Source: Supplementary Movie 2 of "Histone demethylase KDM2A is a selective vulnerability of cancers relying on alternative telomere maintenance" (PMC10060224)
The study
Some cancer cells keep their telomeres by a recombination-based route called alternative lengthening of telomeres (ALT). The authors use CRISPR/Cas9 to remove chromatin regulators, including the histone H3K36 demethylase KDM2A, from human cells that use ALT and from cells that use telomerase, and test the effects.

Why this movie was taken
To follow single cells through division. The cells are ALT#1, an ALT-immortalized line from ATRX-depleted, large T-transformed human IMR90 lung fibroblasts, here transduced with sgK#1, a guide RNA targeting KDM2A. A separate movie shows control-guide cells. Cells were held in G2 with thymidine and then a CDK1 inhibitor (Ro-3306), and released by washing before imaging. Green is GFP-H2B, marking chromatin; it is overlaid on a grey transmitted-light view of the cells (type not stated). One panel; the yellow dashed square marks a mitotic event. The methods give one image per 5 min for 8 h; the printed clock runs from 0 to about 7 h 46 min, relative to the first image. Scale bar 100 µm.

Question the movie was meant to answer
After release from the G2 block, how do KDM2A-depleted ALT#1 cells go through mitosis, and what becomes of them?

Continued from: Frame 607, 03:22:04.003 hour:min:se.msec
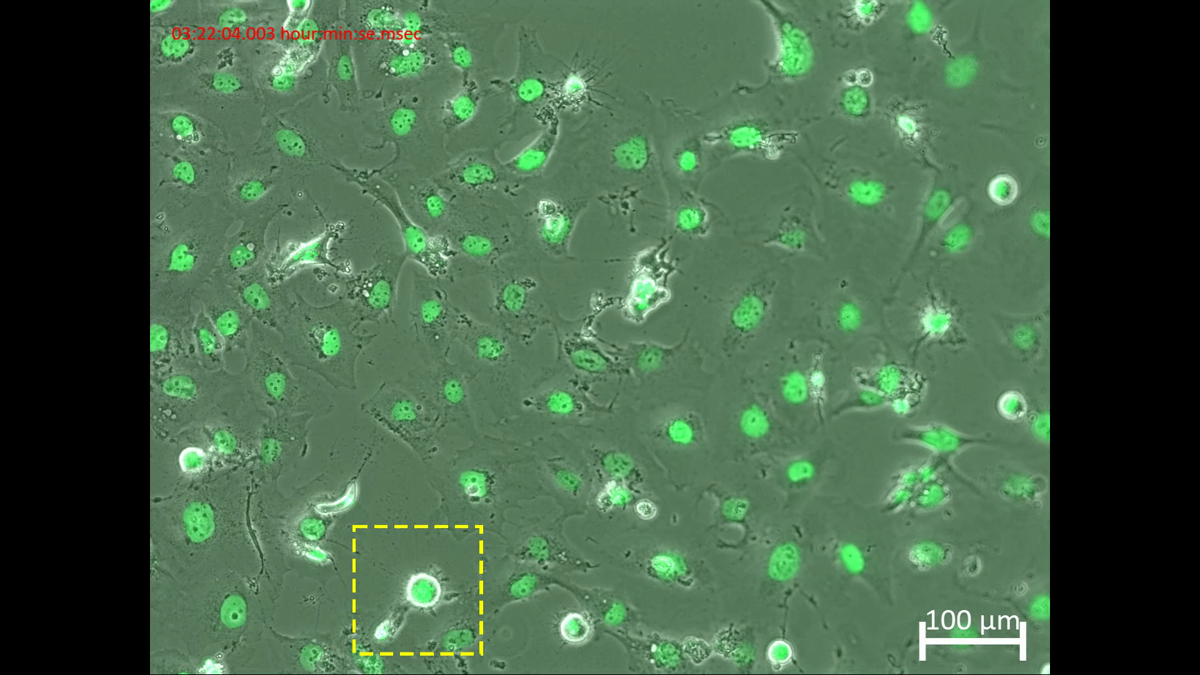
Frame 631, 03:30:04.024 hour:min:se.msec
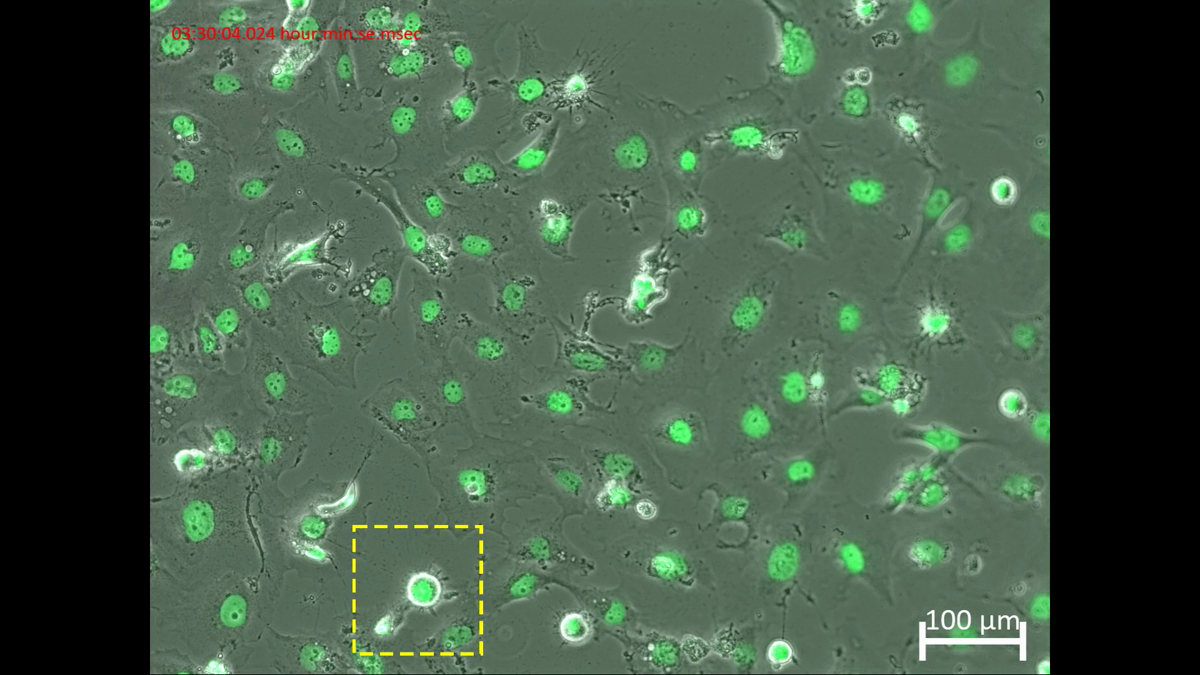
A long-rounded cell now segregates its chromosomes in two. At the left edge, next to two flat cells, a cell round since at least 44 min keeps one H2B-labelled mass at 3 h 22; by 3 h 24 it is cleft, and by 3 h 28 two sets lie apart, about 15 µm from each other at 3 h 30, as the body starts to lengthen. This is anaphase: the checkpoint must have been satisfied or overridden, letting APC/C trigger separase to cut the cohesin holding sister chromatids. Some cells here can therefore still build a spindle with two working poles after a hold of more than two and a half hours. Whether cytokinesis follows cannot be judged yet.

The boxed cell stays round with one compact chromatin mass, now about 166 minutes after rounding fully, so prolonged mitosis remains the likeliest reading. The central cell keeps its irregular form around regathered chromatin, and the lower-right trio keeps its three nuclei. Most spread cells keep nucleolar spots, and no new cell clearly rounds up, so mitotic entry has slowed or paused over these eight minutes.

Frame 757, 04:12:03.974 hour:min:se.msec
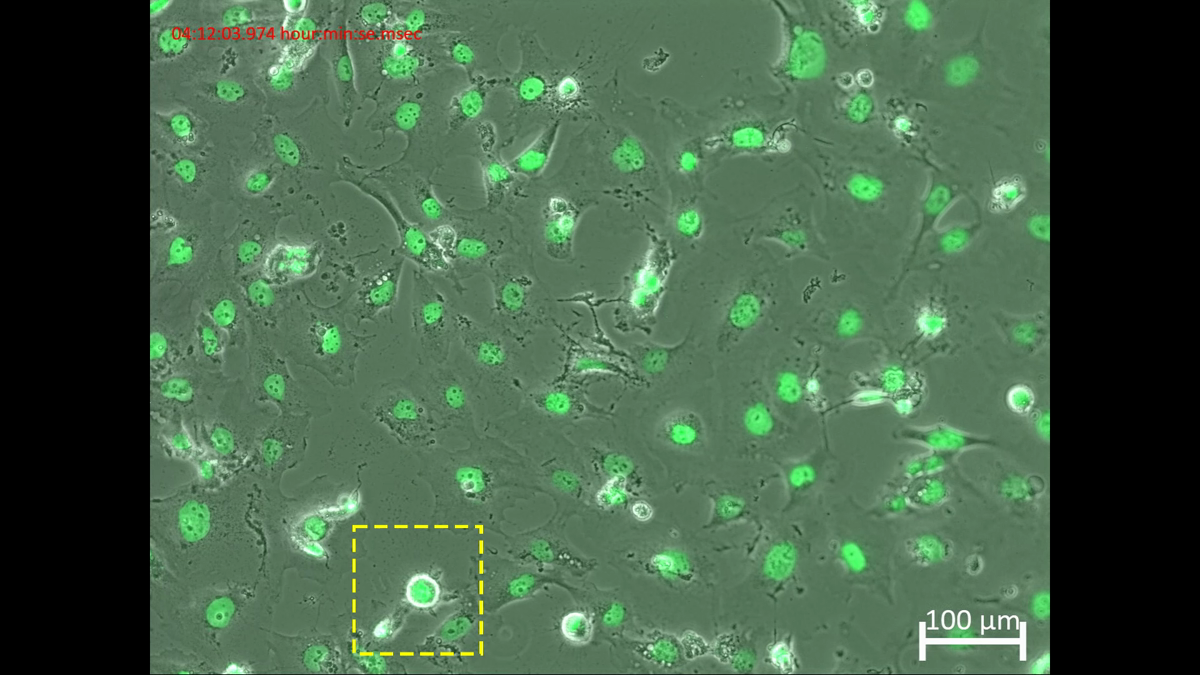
Held cells are now leaving mitosis by different routes. The left-edge cell completes the visible steps of division: a furrow narrows it at 3 h 34, two bodies with one H2B-labelled set each are apparent by 3 h 36, and by 4 h 12 both nuclei are rounding out in flattening cytoplasm about 36 µm apart. A faint, beaded H2B thread appears to join them around 4 h–4 h 04, so some chromatin may have lagged between the daughters.

The cell left of centre keeps its branched, contracted shape until about 3 h 58, then by 4 h 04 spreads into a broad oval body with several H2B lumps, still there at 4 h 12. Nuclear envelopes are probably re-forming around scattered chromosome groups, without daughters. The central cell also spreads around lobed chromatin, as expected after its failed multipolar anaphase.

Two other round cells lose their smooth edge. The one near the right edge is blebbing by about 3 h 46 around one shrinking compact mass, which favours death. The one at the lower edge distorts from 3 h 56, and its H2B signal looks double for a few minutes near 4 h, so attempted segregation is possible.

The boxed cell remains round with one chromatin mass after about 208 minutes, so delay varies greatly between cells. Without a comparison with control cells, none of this can be credited to KDM2A loss.

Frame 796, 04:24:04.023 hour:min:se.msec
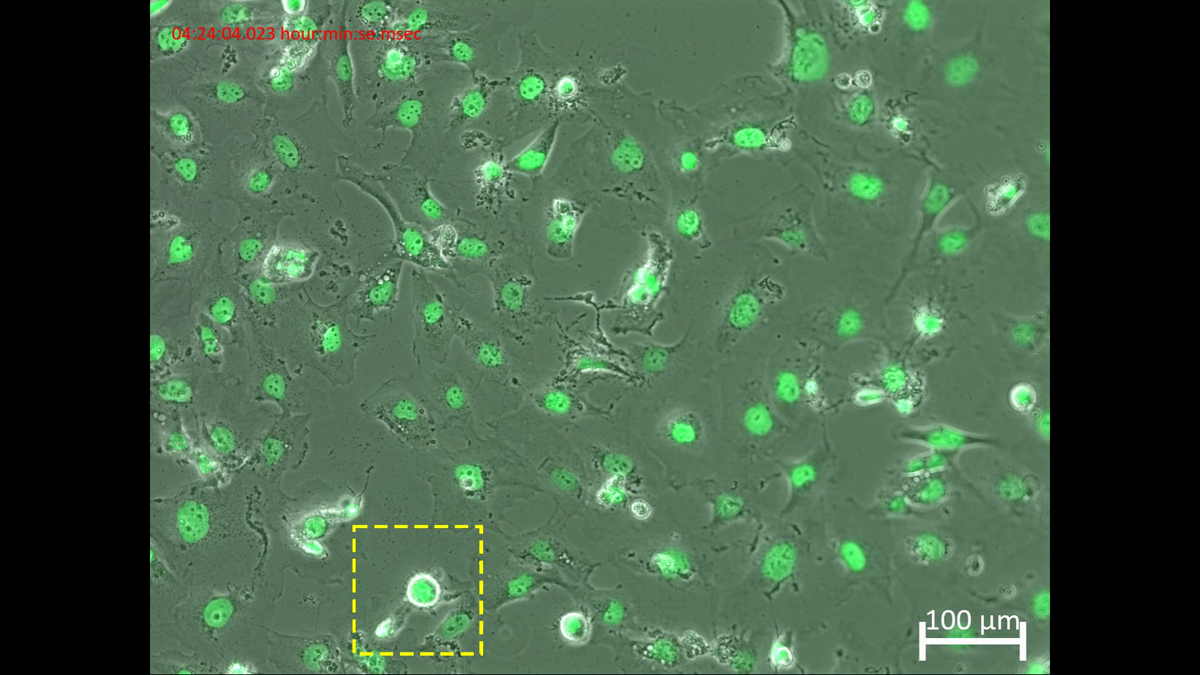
A spread cell in the upper middle, beside the pointed cell, is now probably dying from interphase. It begins to draw in at about 4 h 10–4 h 14, and by 4 h 16 is a small bright body with compact H2B-labelled chromatin and granular remnants around it. It has not re-spread by 4 h 24. Collapse within minutes without a smooth rounded stage suggests myosin-driven contraction as adhesions fail, as in apoptosis, but chromatin fragmentation is not clear.

The cells that left rounding keep moving toward interphase shape. The central cell extends a thin sheet at its lower end around the lobed chromatin left by its failed anaphase, and the cell left of centre keeps its several H2B lumps, so both are probably becoming multinucleate. The left-edge pair stays separate and flattens further, supporting division. The lower-edge cell smooths and becomes pointed and the right-edge one lengthens, both without clear daughters, so neither fate is settled.

The boxed cell is unchanged, round with one chromatin mass after about 220 minutes.

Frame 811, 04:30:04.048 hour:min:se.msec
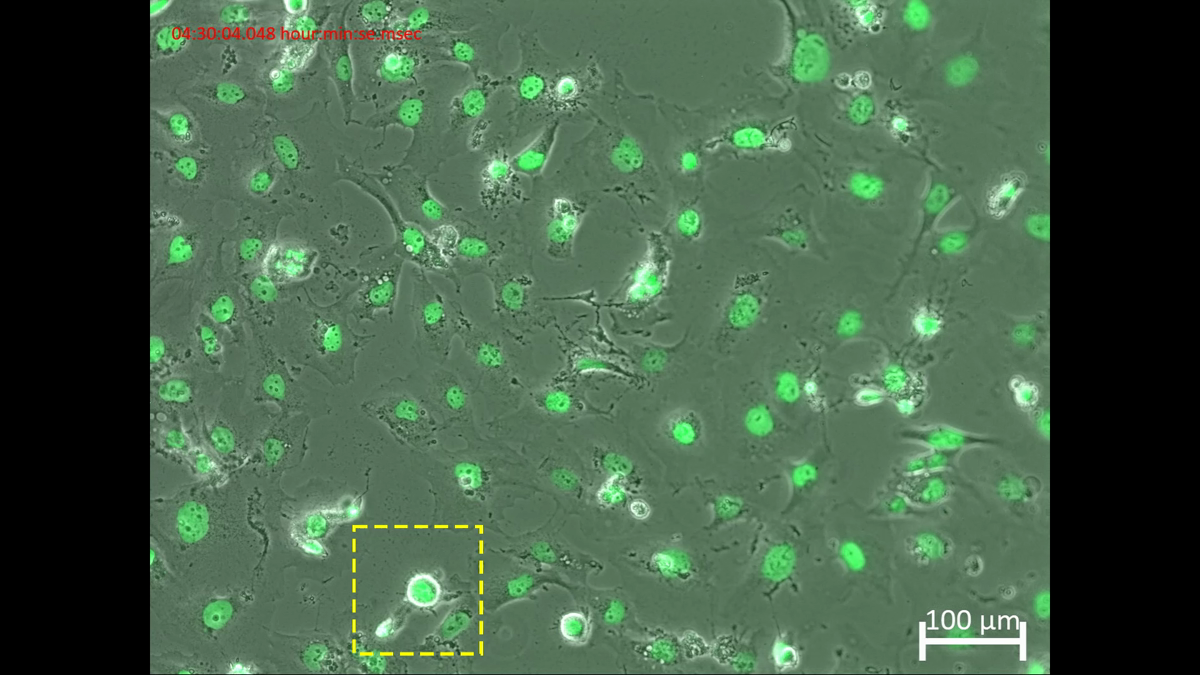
A second held cell at the right edge, below the one that lengthened earlier, now loses its mitotic-looking rounded shape without dividing. Its margin is smooth at 4 h 26, distorted by 4 h 28, and by 4 h 30 a large lobe bulges from one side while the H2B-labelled chromatin stays in one compact mass in the main body. The protruding lobe holds little visible H2B and there is no second chromatin set, so this is a bleb rather than a forming daughter. The even cortical tension of a rounded cell has probably given way to local contraction, with pressure pushing membrane out where the cortex is weak. Apoptosis and disturbed mitotic exit both fit, and earlier blebbing cells re-spread, so its fate is open.

The upper-middle cell that collapsed at 4 h 16 stays compact amid granular remnants, with no recovery, which strengthens interphase death. The boxed cell remains round with undivided chromatin after about 226 minutes, so its delay continues.

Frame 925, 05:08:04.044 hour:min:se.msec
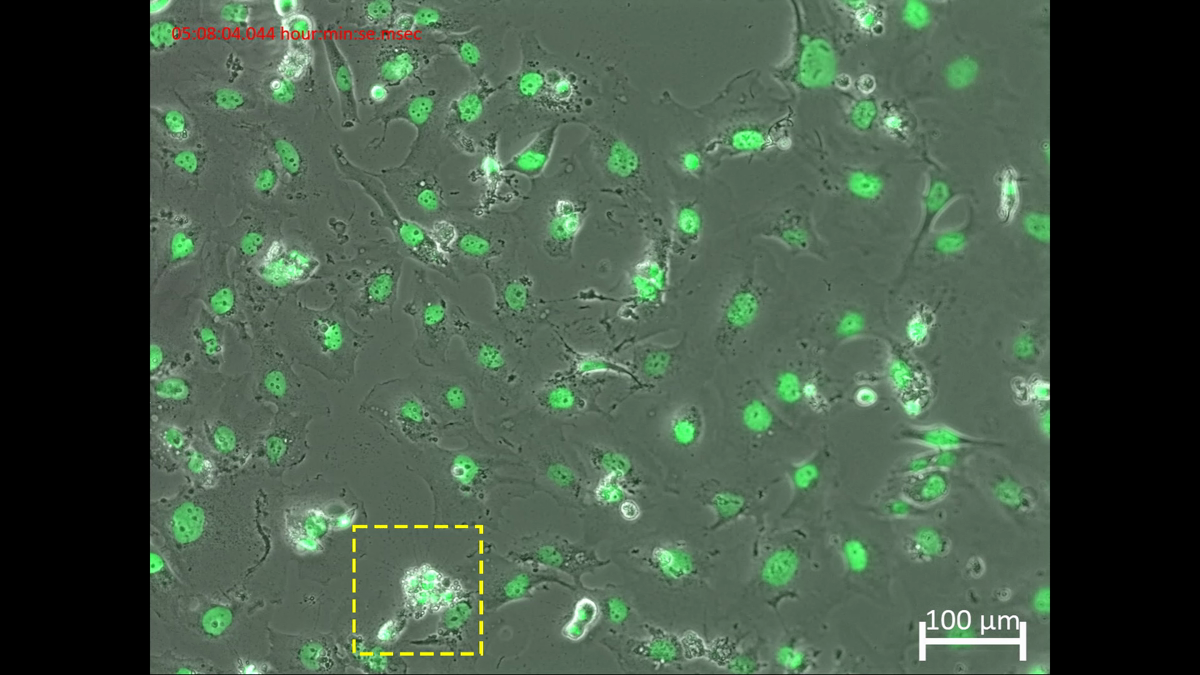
The boxed cell's long mitotic hold ends in a disordered exit without clean division. It stays round with one H2B-labelled mass until about 4 h 40, four hours after rounding. From 4 h 42 to 4 h 48 the body lengthens and throws out lobes while the chromatin is stretched along it into unequal groups; from 4 h 52 the surface breaks into blebs, and by 5 h 08 about five or six separate lumps lie inside. Chromatin that is drawn out before the blebbing starts suggests an attempted, multi-way anaphase like the central cell's, with no furrow making daughters. Caspase-driven contraction and nuclear fragmentation in a dying cell remain possible.

The round cell just beyond the box behaves differently. It is single at 5 h, its chromatin parts in two at 5 h 02–5 h 06, and by 5 h 08 it is a dumbbell with an H2B mass in each lobe and a thin strand between: late anaphase with cytokinesis under way, possibly with bridging chromatin. It had been round since the first images, about five hours.

The lower-edge cell re-spreads with two nuclei side by side, so its chromosomes did separate, into either a binucleate cell or two close daughters. The lower right-edge cell keeps blebbing around shrinking chromatin, which favours death.

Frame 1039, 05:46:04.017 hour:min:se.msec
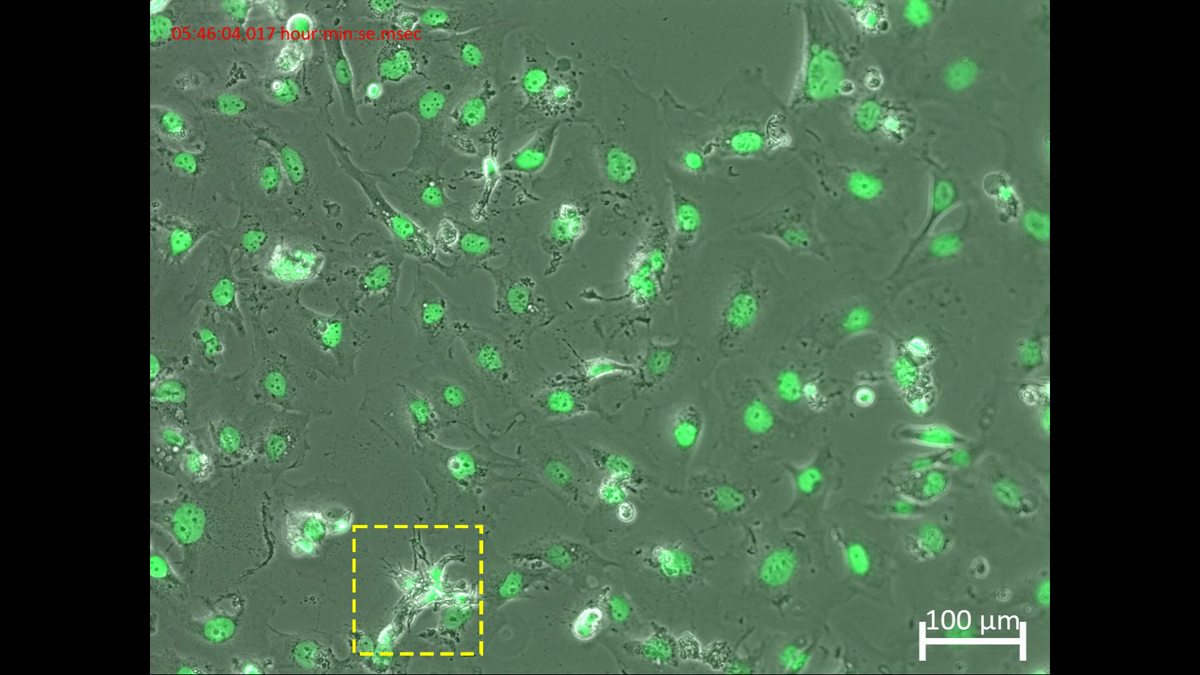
The boxed cell is pulling out of its blebbing state and gripping the substrate again. It stays a cluster of blebs until about 5 h 20, draws out points from 5 h 26, and by 5 h 46 is star-shaped, with long branched processes around several separate H2B-labelled lumps. The cell left of centre passed through a similar branched shape before spreading, so survival with fragmented nuclei is as plausible as the death I mentioned at 5 h 08. Falling CDK1 activity would let adhesions re-form, although retraction fibres left by a shrinking, dying cell could look similar.

The dumbbell cell beyond the box separates its chromosomes but fails to part. Its two H2B masses reach about 20 µm apart at 5 h 12, joined by a thin strand; then one half blebs violently, the masses are drawn back to about 14 µm by 5 h 20, and by 5 h 36–5 h 46 both lie within one oval outline. Its furrow has probably regressed. Chromatin caught in the neck is known to delay abscission (PMC8699595) and could be responsible, but faint H2B between separating sets does not by itself prove a bridge.

The slender right-edge cell swells a large, H2B-poor bleb by 5 h 46, which favours death.

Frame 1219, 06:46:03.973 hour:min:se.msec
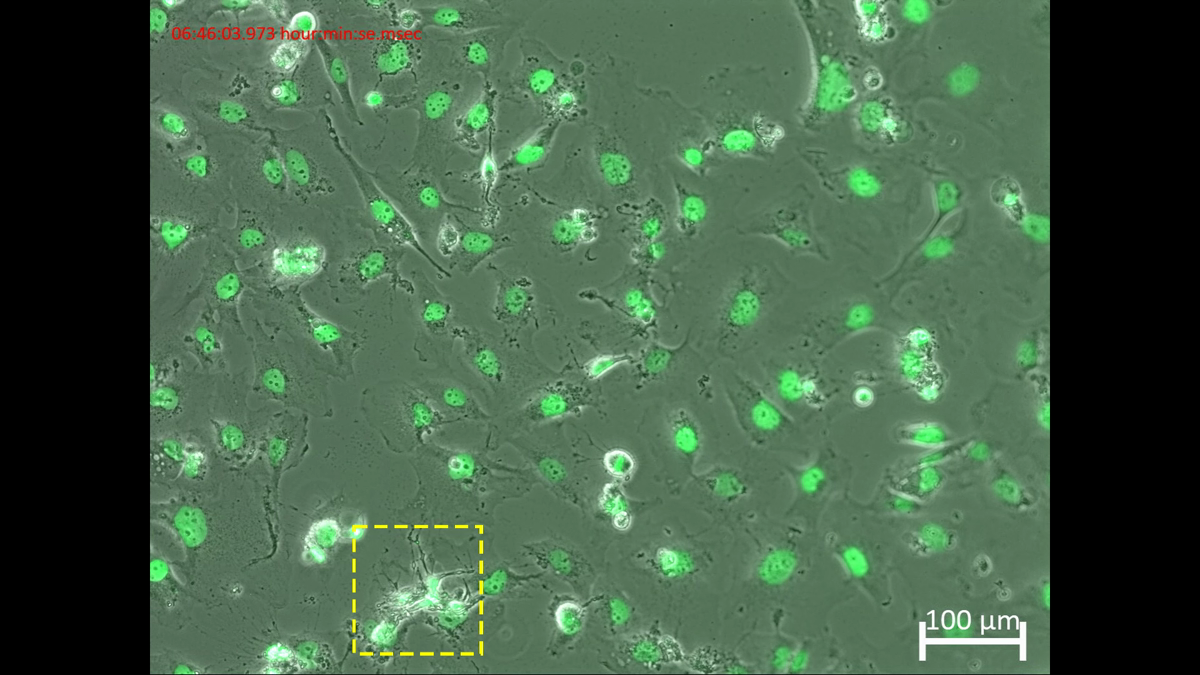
A cell below the centre enters mitosis only now, more than six hours in, suggesting it was not poised in G2 with the first cells. Its nucleus is still flat at 6 h 06; between 6 h 08 and 6 h 16 its H2B-labelled chromatin shrinks from about 530 to 290 µm² while the cell retracts behind a bright margin, so chromosomes condense and the envelope probably breaks down within ten minutes. By 6 h 36–6 h 46 the cell is round with a straight, narrow chromatin bar, a single metaphase plate, but no segregation follows yet.

The boxed cell stays anchored by its long branched processes, with uneven chromatin and no daughters. Its failure to spread smoothly leaves both survival and death while still attached possible.

The central cell's chromatin draws apart into two clusters by about 6 h 06, each made of more than one smooth-edged nucleus, with thinning cytoplasm between them. That fits micronucleated or multinucleate products of its multipolar anaphase, now pulling apart as the cell flattens and crawls. Just left of the box, a lobed cell contracts sharply between 6 h 36 and 6 h 46, entering mitosis or starting to die.

The former dumbbell cell settles with two overlapping nuclei, one bright in a still rounded body and one flatter and dimmer. Its chromosomes were therefore shared out, and it is either binucleate or two daughters lying together.

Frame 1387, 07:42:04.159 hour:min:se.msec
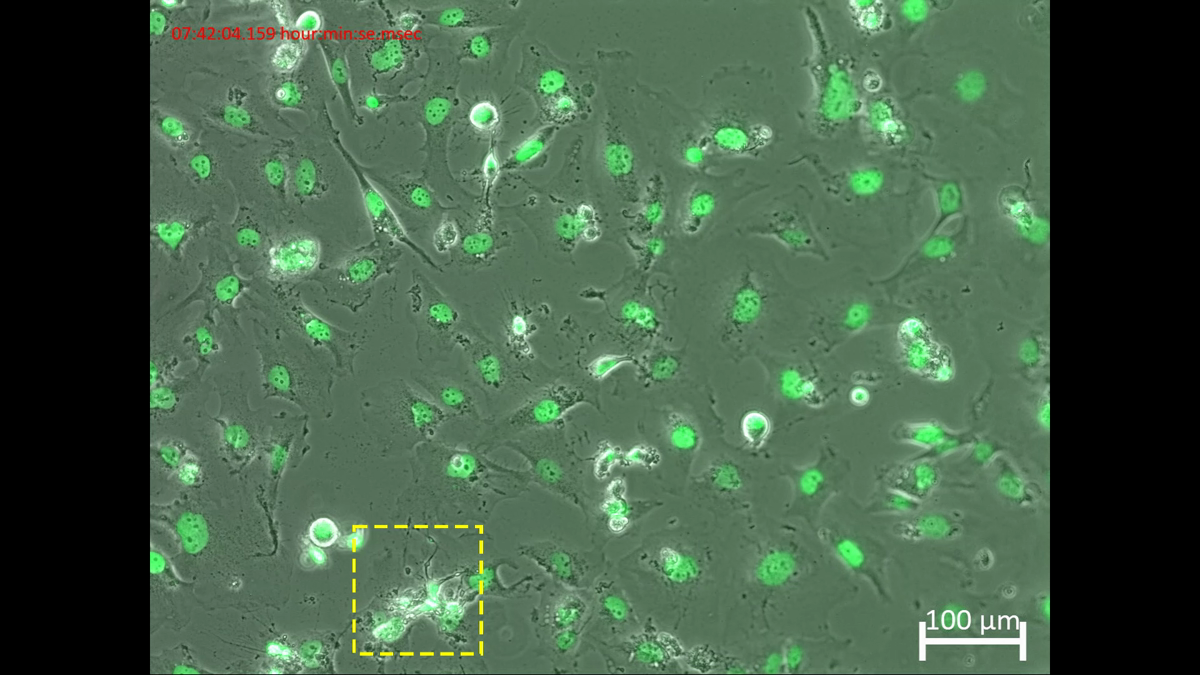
Division is clearly still possible in this population. The late-entering cell below the centre keeps a straight metaphase plate to 7 h 24; the H2B-labelled sets part at 7 h 26–7 h 28, the body elongates and furrows by 7 h 34–7 h 36, and by 7 h 42 there are two blebbing bodies with one set each, about 24 µm apart. Anaphase thus comes about 75 minutes after condensation. A thin H2B strand joins the two sets throughout, which is probably a chromatin bridge, so sister separation may be incomplete. Linked telomeres are one possible source, but nothing here marks telomeres.

The former dumbbell cell flattens by 7 h–7 h 04 around two distinct nuclei, one of them notched; no boundary shows whether these are two cells or one.

Entry also continues: a flat cell right of centre rounds up by 6 h 54 and one in the upper middle by 7 h 32, both with undivided chromatin, indicating poor synchrony.

Left of centre, a spread cell collapses abruptly at about 7 h, then shrinks amid granular remnants, probably apoptosis from interphase. The contracting cell beside the box becomes smooth and round by 7 h 14, which now favours mitotic rounding.

The boxed cell keeps its branched processes and forms no clear daughters; survival and death remain unresolved.

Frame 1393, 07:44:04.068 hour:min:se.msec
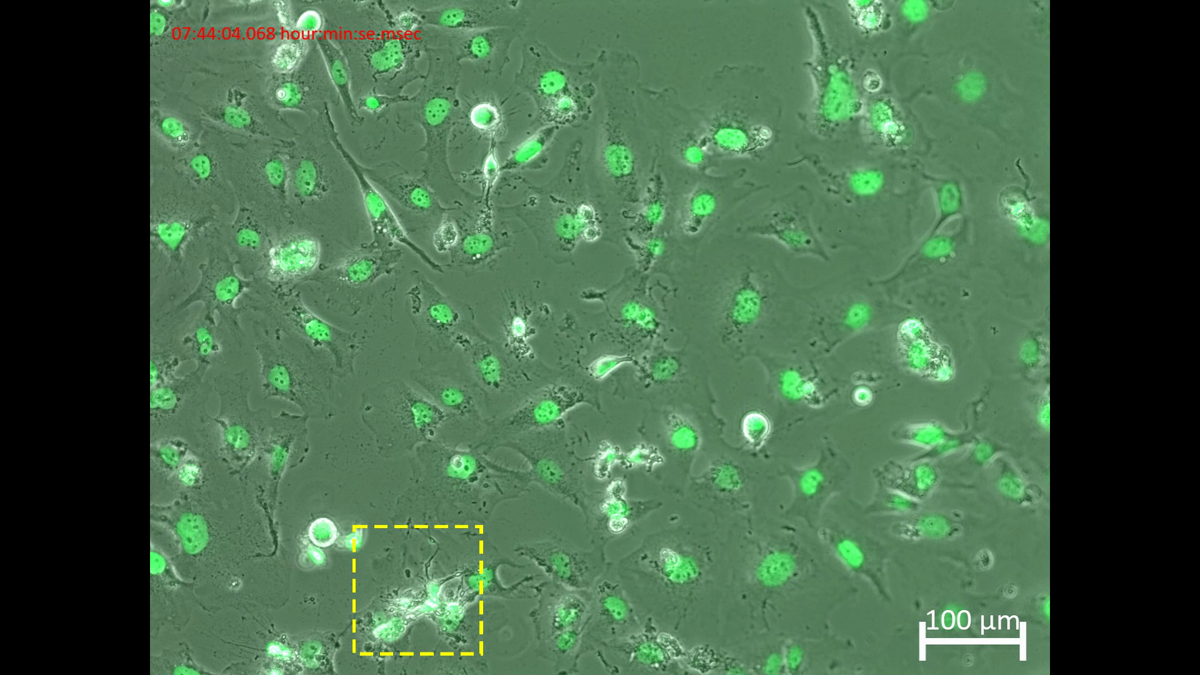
No cell visibly changes stage in these two minutes, as expected for steps that usually take many minutes. The overall rise in background is an illumination or exposure shift, not more H2B.

The two blebbing bodies from the late-entering cell below the centre keep moving apart, but the faint H2B strand between their chromatin sets persists about a quarter of an hour after anaphase. The dumbbell cell seen earlier also reached this stage and was then drawn back together, so failed abscission cannot be excluded. Both bodies have yet to spread, as daughters would if adhesions re-form.

Three cells remain round with undivided chromatin: the one beside the box (about 30 minutes), the one right of centre (about 50 minutes) and the upper-middle one (over 10 minutes), whose thin radiating strands are probably retraction fibres marking old adhesions. These times are still compatible with ordinary mitosis, so they show no delay. The boxed cell stays branched around uneven chromatin with no clear daughters, leaving survival and death unresolved.

